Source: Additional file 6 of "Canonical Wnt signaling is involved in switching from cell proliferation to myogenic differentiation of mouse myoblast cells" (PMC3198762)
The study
The authors use C2C12 cells, a mouse myoblast line that can form muscle fibres in low serum, and test how different Wnt proteins and small-molecule inhibitors affect proliferation, migration and muscle differentiation.

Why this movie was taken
It is one of four scratch-wound movies (eGFP control, Wnt3a, Wnt4, Wnt5a). Cells were transfected with a plasmid expressing HA-tagged Wnt4; two days later the monolayer in a 35 mm dish was scratched with a toothpick to leave a cell-free strip. Single-panel phase-contrast view, with no fluorescent marker, so transfected cells cannot be told from untransfected ones (elsewhere the paper gives about 10% transfection efficiency). Images every 5 min for 16 h. No clock or scale bar is visible in the frames supplied; the file has more distinct frames than this interval predicts, so the time per frame is uncertain.

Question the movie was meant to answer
How do myoblasts in a Wnt4-transfected culture behave at and around a scratch over time?

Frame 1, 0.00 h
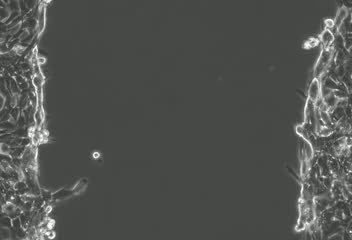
C2C12 myoblasts are adherent, mononucleated muscle precursors that crawl individually or in loose streams. After a scratch, a cell at the edge loses contact with its neighbours on one side, and in such cells Rac-driven actin polymerisation normally extends lamellipodia into the space, new integrin adhesions grip the dish, and myosin pulls the cell body forward. Secreted Wnt4 could alter this through β-catenin or non-canonical signalling to the cytoskeleton. With perhaps 10% of cells transfected, any effect may come largely from Wnt4 reaching untransfected neighbours, and it can be judged only against the eGFP control.

At this moment the culture looks freshly wounded and has barely begun to respond. Two dense, confluent sheets face a nearly empty strip, and their margins are smooth and strongly phase-bright, which suggests that the severed edge has retracted or curled into a thick rim, with border cells lying along the cut. Few broad, thin protrusions reach out. One exception is a slender cell or short chain extending from one margin, either an early migrant or a strand left by the toothpick. Rounded, refractile cells and clumps along both edges, plus one isolated in the gap, are probably damaged or detached cells, although some could be mitotic.

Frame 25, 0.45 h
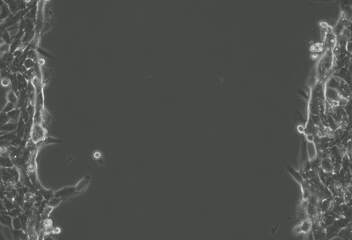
The wound edge is moving from recoil to re-spreading, without yet advancing. The thick, phase-bright rim softens along the upper part of both margins, and thin, less refractile cell borders replace it, so curled border cells are probably flattening and regaining grip on the dish. On one margin, a clump of rounded cells resolves into a broader outlined body, suggesting that some of those cells are viable rather than debris.

Narrow, dark processes now project from several border cells, some new and others longer. These are probably actin-driven exploratory extensions, but the cell bodies have not followed and the gap is essentially unchanged. The slender chain barely extends, which weakens the early-migrant reading. Beside it, the margin bows into a smooth concave arc between anchored points, as expected if contractile tension spans poorly attached cells.

A newly rounded cell within the sheet could be entering mitosis or detaching. Nothing here isolates a Wnt4 effect.

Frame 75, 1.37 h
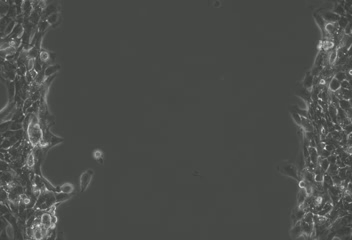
Border cells have largely re-spread and are starting to polarise into the wound, although the strip remains wide open. The thick refractile rim breaks up along both margins into thin cell outlines. Narrow processes broaden into wedges and fans whose tips gain little ground, probably as Rac-driven lamellipodia fill in around established adhesions. Concave edges between these points suggest that contractile tension persists. One rounded border cell gives way to a flattened, protruding edge, so it probably re-adhered; the clump farther along that margin stays refractile.

The slender chain holds for most of the interval, then separates abruptly near the end. Its outer cell becomes isolated as an elongated body, while a rounded body appears at the stump. This suggests that a stretched cell-cell link failed and the inner cell recoiled, although mitotic rounding is possible. The outer cell has hardly moved forward, so this is separation rather than demonstrated migration. Nothing here is attributable to Wnt4.

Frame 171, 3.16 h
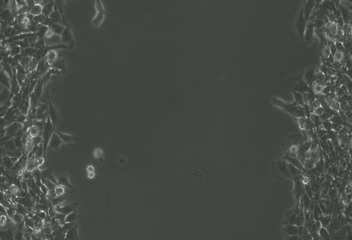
The wound edge has shifted from re-spreading to modest advance, and an isolated cell in the gap has probably divided. That cell, the outer one from the broken chain, stays elongated and nearly stationary until about 2.86 h, when it narrows and becomes more refractile. It is a single smooth sphere by 2.93 h and stays one until about 3.1 h; at 3.16 h two equal, bright, touching spheres replace it. Rounding and then an even split fit mitosis, with cortical actomyosin rounding the cell and RhoA-driven contraction separating the daughters. Apoptotic fragmentation seems less likely, though re-spreading would settle it.

The stump cell or its neighbours flatten by 2.56 h, and fan-shaped protrusions fill the concave arc. The nearby refractile clump also resolves into spread cells, supporting recovery of adhesion. On the opposite margin, one border cell extends a long process while neighbours spread broad lamellae. An elongated cell or pair enters along the strip from outside the field.

The rounded cell in the gap never spreads, so it is probably non-viable. The gap loses only about 7% of its area, and none of this isolates a Wnt4 effect.

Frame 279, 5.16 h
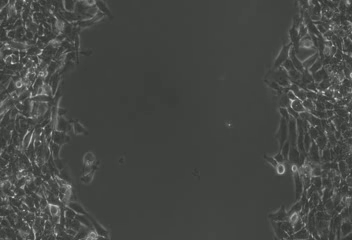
The wound edge now advances unevenly, and division adds cells to it. In the gap, the paired spheres flatten within about 0.7 h into two adherent, touching cells, confirming division. They stay together and barely migrate, so space alone does not drive rapid crawling here. The nearby rounded cell shrinks by 3.82 h, consistent with death, and its remnant merges into the pair's outline by 4.83 h, perhaps swept up or engulfed.

From the adjacent margin, a border cell draws its body into its leading process, thins its tail and breaks free by 4.16 h. This probably reflects myosin-driven rear retraction and weak cell-cell adhesion. It then stays close to the margin. Elsewhere, the incoming pair joins the sheet, wedges of elongated cells push forward, and border cells on the opposite side enclose a small space. There, a cell rounds at 4.49 h, becomes a doublet and flattens, probably another division.

The mid-margin near the escaped cell still lags, and no Wnt4 effect is separable.

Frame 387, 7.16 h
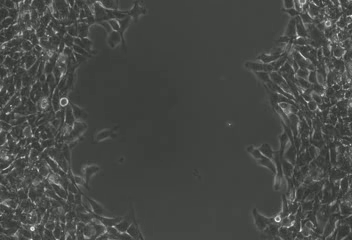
The sheets now advance mainly as multicellular wedges. On both margins, clusters of elongated cells push well ahead of the concave stretches between them, probably because leading cells with strong lamellipodial traction draw out followers that stay loosely attached. The mid-margin near the escaped cell moves forward but still lags.

That cell's freedom was temporary. It lies against the margin as a spindle through 6.16 h, separates again by 6.50 h, and then moves farther into the gap, elongated. This fits weak, reversible cell-cell adhesion. The sister cells do the reverse, staying near their birthplace until one is contacted by the advancing margin.

Proliferation continues alongside migration, including at the free edge. In the opposite wedge, two cells are round by 5.38 h; one is a doublet by 5.72 h and the other probably divides too, while the small enclosed space fills. A cell on the wedge's shoulder and a border cell just below the wedge are both rounded by 5.72 h. The border cell is a doublet by about 5.98 h and re-flattens by 6.7 h; the shoulder cell is a doublet by about 6.3 h. Two rounded cells lower on that margin re-flatten, and a border cell opposite has newly rounded, its fate open. Division probably supplies cells to the wedges, but their advance need not depend on it, nor on Wnt4.

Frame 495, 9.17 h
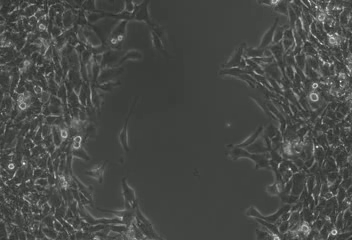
The lagging mid-margin is now catching up, so the front is evening out rather than advancing only as wedges. Above the escaped cell, the margin is still smooth and concave until about 7.83 h. Thin lamellae then spread from it, and elongated cells follow into the gap. Protrusion and traction have probably overcome the tension along that edge, with possible help from crowding behind it. The opposite wedges also advance, narrowing the strip.

Division continues at the edge: just below this region, rounded cells become two doublets by 8.84 h, and one has largely re-flattened by 9.17 h. A cell in the opposite wedge is a sphere by 8.06 h and two-lobed by 8.28 h, then loses refractility, so it has probably divided.

The escaped cell becomes three-pronged, then a long spindle parallel to the wound. It keeps pace with the front until about 8.9 h, so a cell without lasting neighbours can migrate at the speed of the sheet; it then stops gaining ground once it lies along the wound. Competing protrusions probably resolved into one axis that no longer points across the gap. The contacted sister cell is free again by 7.83 h, so that contact was transient. No Wnt4 effect is separable.

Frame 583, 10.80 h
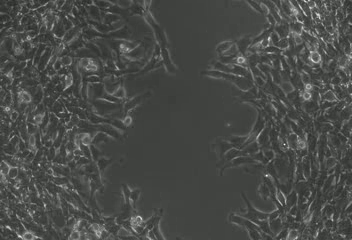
The lagging mid-margin now advances as a broad front, and its cells turn to face the gap. Border cells there lie mostly along the wound at first, tilt by about 10.26 h, and point outward by 10.80 h. Rac-driven protrusion at the free edge has probably repolarised them and drawn followers along, although crowding behind could also push.

The advancing sheet reaches the escaped cell by about 10.52 h. The cell itself has barely moved since 9.17 h, so its isolation ends because the sheet caught up. It thickens and becomes more refractile from about 10.6 h, then rounds in place between 10.77 and 10.80 h, leaving a thin strand that may be a retraction fibre; mitotic entry is likely. The free sister cell also merges into the margin.

Several leading cells pause to divide. Cells at the tips of the lower projection and upper wedge round and re-spread within roughly 0.5 h, probably after mitosis, and another in the opposite wedge forms a doublet by 10.26 h. The wedges still advance, cutting the narrowest gap by more than half, so division does not stall the front. No Wnt4 effect is separable.

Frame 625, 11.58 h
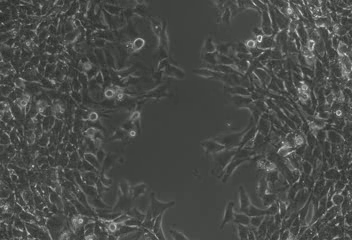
The opposing upper wedges are about to bridge the wound: their tips now stand roughly a cell width apart, less than half of the previous separation, with no visible contact. Just below, elongated cells of the once-lagging margin reach farther out. The opposite lower wedge also gains ground, and the leader on the lower projection spreads into a multi-pronged shape, probably using lamellipodial traction. The concave arc between the wedges opposite still lags, while cells behind it align in streams.

The rounded escaped cell becomes two-lobed by about 11.1 h, then elongates and flattens, supporting mitosis. A cell that had migrated alone has thus divided soon after the sheet reached it. Inside the opposite sheet, a large rounded cell gives way to a pair by 11.32 h, probably another division. Not every rounded cell recovers, however: one behind the lower wedge rounds at about 11.0 h, shrinks, and becomes a granular clump by 11.58 h, suggesting blebbing or death. Several cells have newly rounded, their fates open. No Wnt4 effect is separable.

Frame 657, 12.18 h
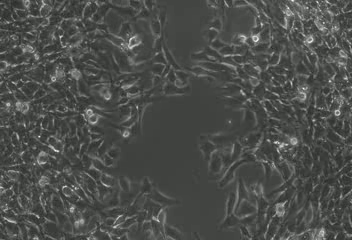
The upper wedges now bridge the wound, joining the sheets and separating the upper gap from the lower. Their tips close the last cell width by about 11.9 h and remain together at 12.18 h. Contact often suppresses protrusion through contact inhibition of locomotion, but whether these cells form cadherin junctions is not visible. Beneath the bridge, a cell stretches farther along it, leaving a smooth concave edge probably under tension. The lower gap remains wide, although fans begin to fill the lagging arc opposite.

Cell turnover continues. A large rounded cell behind the bridge stays spherical until 11.88 h, turns irregular by 11.95 h and is lobed by 12.08 h. It dims a little by 12.18 h but has not re-spread, so cytokinesis is likely and blebbing still possible. The pair near the once-lagging margin flattens. Below it, an unequal rounded pair appears by 11.97 h, so division or a rounding neighbour are both possible. Behind the opposite lower wedge, the granular clump largely disperses, consistent with death, and cells curve around a widening pocket there. No Wnt4 effect is separable.

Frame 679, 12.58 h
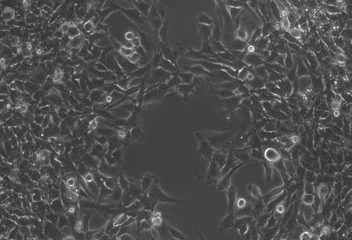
The bridge between the upper wedges holds and is being reinforced, while the lower gap closes only slightly. The smooth, stretched edge beneath the bridge gives way to short, ragged protrusions by about 12.5 h, so the cells there have probably relaxed tension and begun exploring the lower gap. Opposite, a thin fan reaches a little farther from the lagging region.

Rounding dominates this interval. On the lower projection, a spread cell rounds by 12.25 h and forms a doublet by about 12.4 h, probably by division. At the upper rim of the pocket behind the opposite lower wedge, an unusually large cell rounds at 12.25–12.38 h and stays a single, smooth body; mitotic entry is likely, but swelling is possible. A smaller cell rounds in the pocket. The unequal pair on the once-lagging margin flattens.

Behind the bridge, the large lobed cell resolves into about three rounded bodies by 12.4–12.5 h. A division into three would be abnormal, as can follow from extra centrosomes or tetraploidy; an ordinary division beside a rounding neighbour, or a large bleb, could look the same. No Wnt4 effect is separable.

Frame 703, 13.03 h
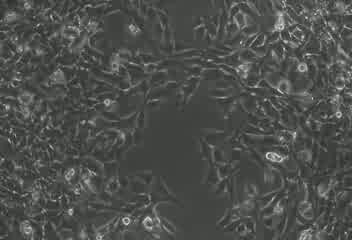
Rounding events now resolve, mostly in favour of division, while the bridge holds and thickens. Above it, cells spread into the small upper gap, which loses about a third of its area; the wider lower gap loses only about a seventh, probably because the narrow space can be filled from its sides and from the bridge.

The unusually large cell above the pocket stays a smooth sphere until 12.77 h, becomes irregular and lobed from 12.81 h, and is elongated with two compartments by 13.03 h. This favours mitosis over simple swelling: anaphase elongation and RhoA-driven furrowing, with cortical blebbing, could give this sequence, although separate daughters are not yet clear. The pocket cell elongates by 12.66 h and then flattens, and a rounded cell in the opposite sheet becomes a doublet by 12.96 h, so both probably divide.

Of the three bodies behind the bridge, two flatten, consistent with daughters re-spreading, while the third shrinks and turns granular, suggesting death. Another cell newly rounds within the sheet.

Beneath the bridge, one process lengthens into the gap without its cell body clearly following. No Wnt4 effect is separable.

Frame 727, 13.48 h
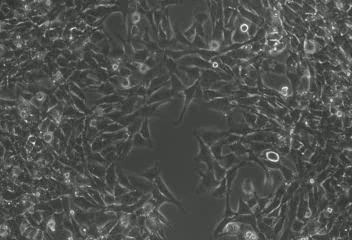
The upper gap above the bridge is nearly filled, losing more than half of its remaining area as elongated cells from both sides and from the bridge spread into it. The lower gap loses about a fifth of its area and stays open.

The large cell above the pocket divides ambiguously. It holds a constricted, two-compartment outline until 13.33 h, but by 13.36 h it is one smooth oval, and it remains so at 13.48 h. If it was in cytokinesis, the RhoA-driven furrow may have regressed, leaving a binucleate cell; but the change takes a single image, so one daughter may simply have come to overlie the other.

Elsewhere, division appears more normal: a round cell on the lower projection becomes a doublet by 13.18 h and flattens by about 13.40 h. Within the opposite sheet, another rounds up sharply, shrinks by 13.25 h and becomes small and lobed by 13.40 h, leaving division or apoptotic blebbing open. A cell behind the bridge newly rounds by 13.25 h and stays spherical.

Beneath the bridge, the process lengthens modestly and then slows, still joined to a body anchored at the bridge. No Wnt4 effect is separable.

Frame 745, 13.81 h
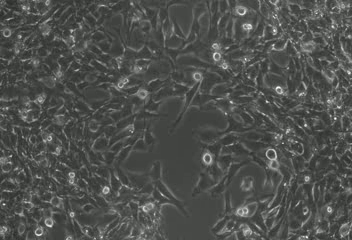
Division dominates this interval, yet closure does not visibly slow: the lower gap loses nearly a fifth of its area, at about the rate of the preceding interval, so other edge cells keep advancing while some round up. The upper gap is reduced to a sliver. Behind the bridge, a doublet appears between 13.53 and 13.59 h, and another sphere in the same sheet is paired by about 13.8 h. A rounded cell in the opposite sheet is paired by 13.70 h, and a cell at the pocket's lower rim rounds by 13.64 h and looks paired by 13.81 h. These abrupt splits fit cytokinesis.

At the edge above the pocket, a spread, elongated leader becomes a sphere between 13.77 and 13.81 h. Mitotic entry is likely, with adhesions disassembling and cortical actomyosin tightening, but its fate is open.

The large oval cell rounds by 13.59 h as a smaller, less refractile body emerges beside it and then dims. This fits a daughter that had been hidden by overlap, so completed division now looks likelier than furrow regression, although a neighbour or an unequal division is possible.

Beneath the bridge, the process becomes a slender spindle and gains a little ground, while a cell rounds at its root. No Wnt4 effect is separable.

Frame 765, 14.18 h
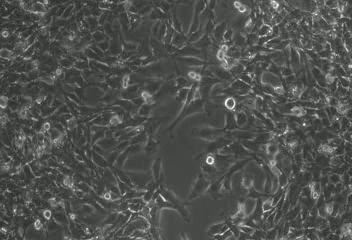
The lower gap is now being closed from both ends. Opposite the spindle beneath the bridge, a broad, thin lamella fills much of the concave space and nears the spindle's tip by 14.18 h, probably by Rac-driven spreading. Farther down, the leader on the lower projection and the tip of the opposite wedge come almost together; contact cannot be resolved.

Division continues alongside. The cell at the spindle's root becomes irregular by 13.94 h and a doublet by 14.18 h, and a sphere behind the bridge is paired by about 14.13 h. At the border just below the bridge, another cell rounds from 13.94 h into a large, smooth sphere, probably entering mitosis. The leader above the pocket remains a single sphere, slightly smaller, its fate still open.

The large oval cell elongates by 13.94 h and loses refractility from 14.05 h, so it is probably re-spreading, which makes death less likely but does not settle whether it divided. No Wnt4 effect is separable.

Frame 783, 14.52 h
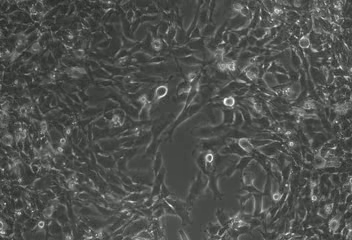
The opposing sheets are meeting beneath the bridge, closing the lower gap from its upper end. The spindle and cells opposite now lie alongside one another as parallel, elongated bodies with little clear space between them. Contact may be aligning them, though junctions cannot be seen. Farther down, the gap stays open and the two facing tips change little.

Recently divided cells return to the substrate: the doublet at the spindle's root flattens from about 14.40 h, supporting division, and others behind the bridge also re-spread. The large sphere just below the bridge stays smooth through 14.46 h, then becomes lobed by 14.52 h, probably as RhoA-driven cytokinesis begins. Near the bridge on the opposite side, a cell abruptly rounds between 14.46 and 14.52 h while retaining a thin tail, perhaps a retraction fibre; mitotic entry is likely.

The leader above the pocket becomes irregular from 14.24 to 14.35 h, then a smaller oval. Blebbing, unequal or overlapped division, and early death remain possible. No Wnt4 effect is separable.

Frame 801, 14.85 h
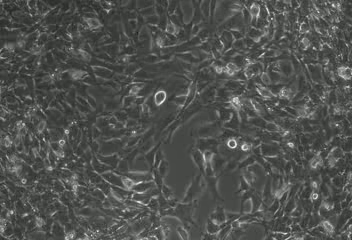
The remaining gap narrows more slowly, and cells already in contact beneath the bridge settle into a continuous, aligned stream. Farther down, the facing tips almost close the space between them; whether they touch is unclear. Contact has probably limited protrusion across the joined region, leaving the free edges below to close the rest.

The rounded leader above the pocket loses its spherical shape by 14.63 h and spreads into narrow, side-by-side bodies, so division is now likelier than early death. The cell that rounded near the bridge stays a smooth, single oval, probably still in mitosis. Across the gap, the lobed sphere becomes granular by 14.63 h and then smaller and irregular, so blebbing or death now competes with my cytokinesis reading.

Above the pocket, between the leader and the place where the large oval cell flattened, two separate spheres appear by 14.59 h. One forms from a cell that was already a pale oval at 14.52 h and the other from a spread neighbour. They are therefore probably two cells rounding at the same time, by mitotic entry or by loss of adhesion, which can produce similar rounding (PMC10165398), and not daughters of the large cell. No Wnt4 effect is separable.

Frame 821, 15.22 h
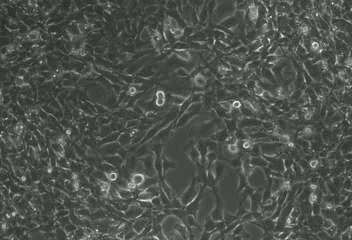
The lower gap is being divided into smaller spaces as the facing tips now seem to meet, with an elongated cell edge spanning between them by 15.22 h, although firm adhesion cannot be judged. Above, the aligned stream persists and thin lamellae spread along the gap's upper rim. The remaining open areas shrink only slightly, as cells in contact probably protrude less.

Division is clearer. The smooth oval cell near the bridge becomes two-lobed between 14.90 and 14.98 h and is a clean doublet by 15.16 h, confirming mitosis, with RhoA-driven furrowing the likely mechanism. Above the pocket, the larger of the two spheres elongates at 14.90 h, becomes lobed by 14.98 h and then loses refractility, favouring division and re-spreading over death; its smaller neighbour stays round.

Across the gap, the irregular body becomes a compact, smooth sphere in the same place by about 15.0 h, which argues against simple apoptotic fragmentation. It may be a daughter that has not yet re-spread, or a cell losing adhesion. Behind the lower projection, two more cells round, their fates open. No Wnt4 effect is separable.

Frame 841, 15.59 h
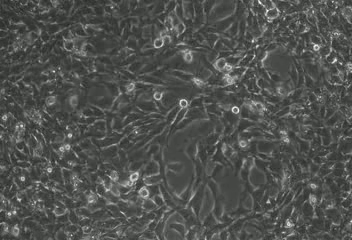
The joined region remains connected while cells there detach to round up or divide, and the smaller spaces below shrink only slowly. The facing tips stay joined by elongated cells, supporting a lasting contact, while short processes reach into the adjoining gap without filling it.

Near the bridge, the clean doublet holds until 15.44 h. At 15.48 h one daughter dims while the other stays bright, and from 15.52 h only the second remains round, so the sisters re-spread at different times. Beside it, an oval cell at the head of the aligned stream becomes a smooth sphere between 15.44 and 15.48 h. Mitotic entry is likely, with actomyosin rounding the body; thin lines still reaching it may be retraction fibres or neighbouring cells.

Within the bridge, one cell becomes two-lobed by 15.54 h, favouring division. Another rounds sharply at 15.28 h, then shrinks into an irregular, granular body, leaving blebbing or death possible. The compact sphere across the gap persists unchanged, its fate open. Behind the lower projection, the larger rounded cell becomes lobed, probably dividing. No Wnt4 effect is separable.

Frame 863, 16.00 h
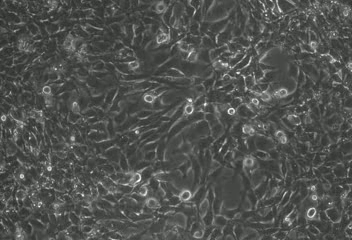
The sheets stay joined across the wound at the end of the movie, but closure remains incomplete. Thin lamellae and fine cell edges extend across the upper part of the gap beneath the bridge, probably through Rac-driven spreading, while a neighbouring lower space and the pocket stay open.

Rounding still interrupts the front. Where the lower tips meet, a connecting cell rounds from 15.72 h and is a smooth sphere by 15.80 h; mitotic entry is likely. The sphere heading the aligned stream becomes two unequal bodies at 15.72 h. The upper shrinks to a bright remnant while the lower stays oval with a tapering tail, so my mitotic reading is weaker: death beside a rounding neighbour fits as well as abnormal division. Within the bridge, the two-lobed cell flattens, supporting division, whereas the granular body becomes a small sphere and disappears by 15.87 h, perhaps detaching.

Migration, division and cell loss thus continue together; without the eGFP comparison, none shows a Wnt4 effect.

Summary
C2C12 myoblasts close a scratch by re-spreading, crawling as loosely attached groups and dividing. Border cells begin curled along the cut (0.00 h) and flatten and extend processes by about 1.4 h; modest advance begins by 3.16 h. Clusters of elongated cells then lead as wedges, with concave stretches lagging between them (7.16 h), probably because lamellipodial traction at the tips outpaces tension along the edge. The lagging margin turns to face the gap by 10.80 h. Opposing wedges meet at about 11.9 h and split the gap: the upper part is nearly filled by 13.8 h, while the lower part closes from its edges as cells align beneath the bridge (14.52 h). The lower tips seem to meet by 15.22 h, but spaces remain at 16.00 h.

Division continues throughout: cells round, become doublets and re-spread, including leaders at the front, without visibly slowing closure. A few rounded cells turn granular or disappear, suggesting death. Contact probably limits protrusion once the sheets join. These mechanisms are inferred, since no molecule is labelled. Times are approximate: the file holds about 288 distinct images, which at the stated 5 min would span 24 h, not 16 h.

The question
Myoblasts in this Wnt4-transfected culture re-spread at the wound, advance unevenly as wedges, divide at and behind the edge, and join across much of the gap without completely closing it. The movie shows this clearly: the open wound at 0.00 h, wedges at 7.16 h, the bridge at 12.58 h, and joined sheets with residual spaces at 16.00 h. The eGFP control movie shows the same wedges, bridge and rounding cells, so these are not peculiar to Wnt4. Its gap closes faster on the same time scale: about 5.8% of the field per hour between 3 and 8 h against about 4.2% here, with half closure near 7.7 h against 9.8 h. Slower closure is thus consistent with less migration or proliferation under Wnt4, but it is one field per condition, the Wnt4 wound starts wider, and transfected cells cannot be identified. The descriptive question is answered well; a Wnt4 effect is suggested, not shown.

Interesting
1. The slower closure sets Wnt4 apart from Wnt5a as well (about 5.9% per hour) and is not explained simply by a wider wound, which affects time to closure more than edge speed. In other work, C2C12 cells stably overexpressing Wnt4 form myotubes spontaneously even in mitogen-rich medium (PMC4433089), so early commitment to differentiation could slow them; lower cell density or chance is as possible. Confidence is low. Repeat many fields with matched density and width, and test Wnt4-conditioned medium on untransfected cells.

2. Isolated cells behave differently from one another. The sister cells stay near their birthplace, but the escaped cell keeps pace with the front until about 8.9 h, then lies along the wound, stalls, is reached by the sheet (10.52 h) and divides (about 11.1 h). Lasting neighbours are therefore not needed for speed, though they may maintain direction; preparing for mitosis could also explain the stall. Confidence is moderate, from only three cells. Track sparse labelled cells with and without cadherin blockade.

3. Two large rounded cells divide oddly. One behind the bridge resolves into about three bodies (12.4 h), of which two spread and one shrinks. Another, above the pocket, becomes two-compartmented (13.03 h), then a single oval (13.36 h), before a second body emerges (13.62 h) and it flattens (14.3 h). Tetraploid cells dividing abnormally would fit, but overlapping daughters or neighbours would too. Confidence is low. Image labelled histone and membrane.

